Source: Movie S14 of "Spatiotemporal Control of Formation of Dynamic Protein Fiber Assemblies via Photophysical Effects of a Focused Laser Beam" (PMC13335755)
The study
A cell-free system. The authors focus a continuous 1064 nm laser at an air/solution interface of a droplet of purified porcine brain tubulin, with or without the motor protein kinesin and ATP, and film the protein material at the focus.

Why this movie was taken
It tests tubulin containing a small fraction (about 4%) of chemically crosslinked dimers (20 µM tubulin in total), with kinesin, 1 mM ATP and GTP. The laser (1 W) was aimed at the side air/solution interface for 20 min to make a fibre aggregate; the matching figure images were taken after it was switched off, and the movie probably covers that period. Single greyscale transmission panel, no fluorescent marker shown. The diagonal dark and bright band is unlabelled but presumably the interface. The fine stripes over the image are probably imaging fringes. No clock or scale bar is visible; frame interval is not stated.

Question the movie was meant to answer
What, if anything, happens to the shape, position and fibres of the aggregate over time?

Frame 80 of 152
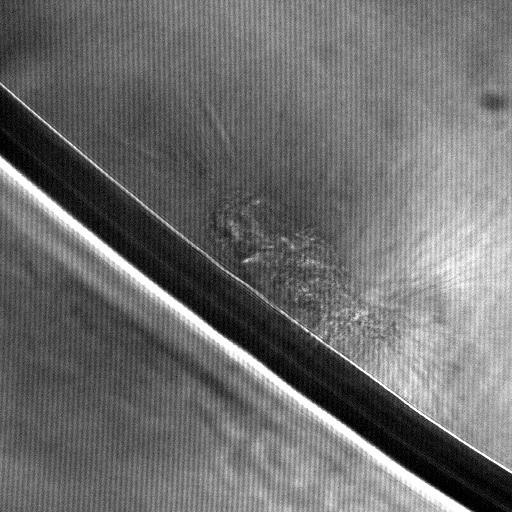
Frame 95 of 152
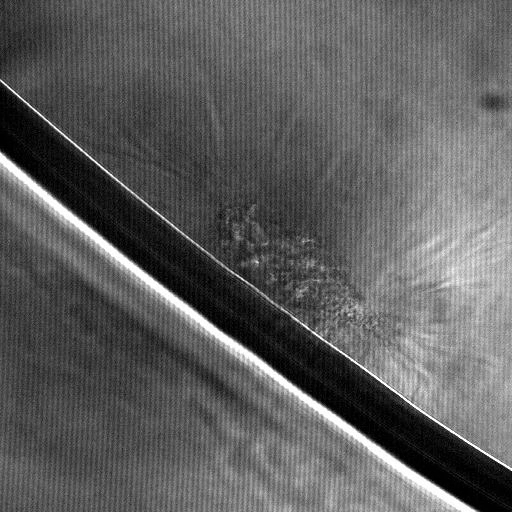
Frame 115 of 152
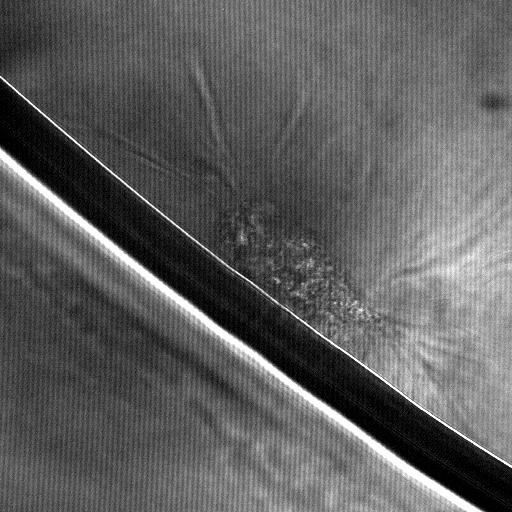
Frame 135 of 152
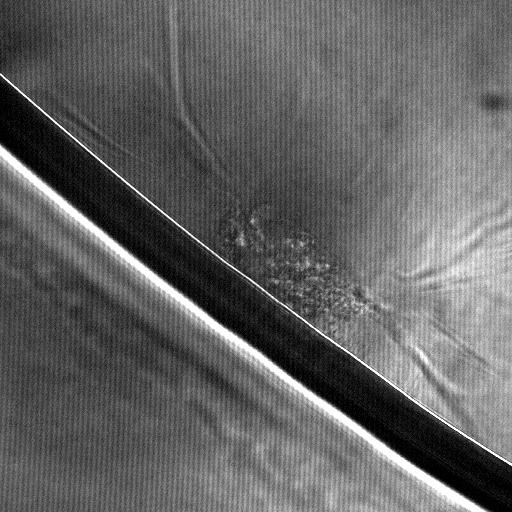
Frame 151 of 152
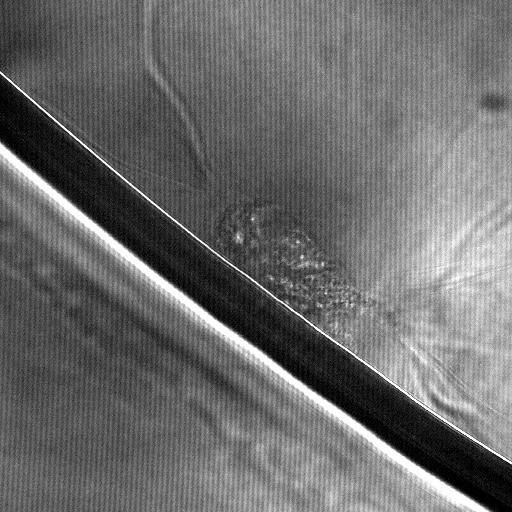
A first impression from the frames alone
Radial bundles coarsen, lengthen and then bend at both ends, like an extensile bend instability. Seen: faint, nearly straight streaks sharpen from about frame 80 and regroup into fewer bundles by about 115-125. The longest extends out of the field by about 133-135. From then to 151 it develops a bend that shifts outward, while the lower-end strand also folds into curves. Established: extensile kinesin-microtubule bundles that are aligned tend to lengthen and then become unstable to bending. Inference: the aggregate may seed a radially aligned extensile network in the surrounding solution, so the active material late in the movie would be the halo and not the laser-made core. The notes treat these as separate events; the shared order align, coarsen, extend, bend at two ends is the unusual part. Shared flow toward the interface remains a serious alternative.

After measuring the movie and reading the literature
Fibre bundles slide outward and bend late
Long microtubule bundles come into view around the laser-made clump and late in the movie the one strand that could be traced lengthens, bends and shifts outward; the outward bundling is already reported by the authors, and the cause of the bend was not tested.

What decides the cause could not be tested: there is no crosslinked movie without ATP or kinesin over this period, no flow tracer and no focal stack. What follows is therefore mainly description.

The movie contains 91 distinct images about 20 s apart, covering 30 min after the laser is off. Long strands do appear around the aggregate. One, above the upper end, could be traced. It lengthens from about 61 pixels at 1200 s to the frame edge at 1480 s, though its apparent length fluctuated earlier. Its bend grows between about 1400 and 1560 s to about 30 degrees, then levels off, and the point of greatest curvature moves outward about 81 pixels in 280 s.

The proposed shared sequence at both ends is weaker. Up to about 1200 s, sharpening of the streaks coincides with sharpening of the air/solution edge, so focus or meniscus change is mixed in. Bundle number falls slightly at the upper end and not at the lower end. A third strand stays nearly straight and swings into the interface. The lower strand hooks only by eye, close to the interface.

In 4 of 8 overlapping intervals the upper strand's later shape is the earlier one translated and rotated, within 1.1 pixels. In the other 4, after about 1600 s, clear reshaping remains. The curve is nearly straight, so this test is weak. It favours a held strand being pushed and pivoted early, without ruling out active bending later.

Other movies fit ATP-dependent activity without proving it here. S7, with ATP and no crosslinker, shows radial streaks becoming longer, brighter, curved bundles. At the side interface the sample without ATP was more stable at 10 of 11 time points. But S10, without ATP, also shows straight fibres lengthening outward, so lengthening alone does not require motors. No other opened movie is crosslinked.

The paper reports outward translation, longer and thicker bundles, and bundle formation in this movie; Figure 6b pictures the late bent strand. It does not discuss the bend. The nearest outside result I opened, PMC9617906, shows bending and buckling of crosslinked microtubule-kinesin networks with motor clusters. The Methods here list dimeric K560-GFP and no depletant, so the same mechanism is an inference.

Judgement: real in one strand of one movie, largely reported already, and ordinary for this system. A crosslinked control without ATP, with tracer beads and focal stacks, would separate pushing, flow, growth and instability.

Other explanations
1. Extensile bend instability, about 15%. For: ATP, kinesin, aligned bundles, lengthening then bending, reshaping after 1640 s, a known instability (PMC10165807, PMC9617906). Against: one levelling bend in 1 strand, no measurable wavelength, a neighbour stays straight; Methods list dimeric K560-GFP and no depletant or clustering agent, and do not state kinesin concentration for this sample. Not excluded: aggregation or crosslinks could couple motors.

2. Flow or meniscus movement carrying strands, about 15%. For: the interface moves both ways during the movie, and the left strand sweeps into it. Against: the edge moves about 4.5 px after 1200 s while the bend moves 81 px; strands at opposite ends extend outward in different directions. Internal flow was not measured: the moving-particle check had no positive case and carries no weight.

3. Focus or meniscus change revealing existing streaks, about 7% as the whole explanation. For: edge and streaks sharpen together up to 1200 s, and the apparent length fluctuates. Against: strand length and lateral shape change after the edge has levelled.

4. Microtubule growth with buckling or passive bending, about 8%. For: 20 uM tubulin with GTP, and straight outward lengthening without ATP in S10. Against: sustained thickening and curved bundles were seen with ATP, not without, in the movies opened. Not separable here.

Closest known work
PMC13335755 (source, opened): same outward translation and longer, thicker bundles; the late bend is pictured but not discussed.
PMC9617906 (passages opened), nearest outside paper: crosslinked, flow-aligned microtubule-kinesin networks bend in-plane or buckle out-of-plane with a finite wavelength; differs in PRC1 crosslinks, motor clusters, flow alignment.
PMC9730755 (passages opened): isolated microtubule bundles bend over tens of micrometres under kinesin-1 clusters.
PMC10165807 (passages opened): motor-driven bend instability of shear-aligned microtubules.
PMC9835929 (passages opened): kinesin-4 phases; bend with a bundling agent.
Left as new: only the measured timing, size and outward shift of one bend in one strand.

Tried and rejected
Arc counting to prove coarsening: no fall at the lower end. S7 peak counts: about 11-13 at frame 75, up to 18-21 at frames 165-180, then 11-15 after frame 225, with rising prominence; so they rise before they fall, and the stage was moved. Tracer search: uninformative. Lower-strand tracing after about 1700 s: discarded. Translation without rotation: poorer in 8 of 8 intervals, 1.4-3.7 px. Rigid motion as a full account: fails in 4 of 8 intervals. Image drift as cause: rejected. Search for laser-trapped tubulin papers found nothing relevant.

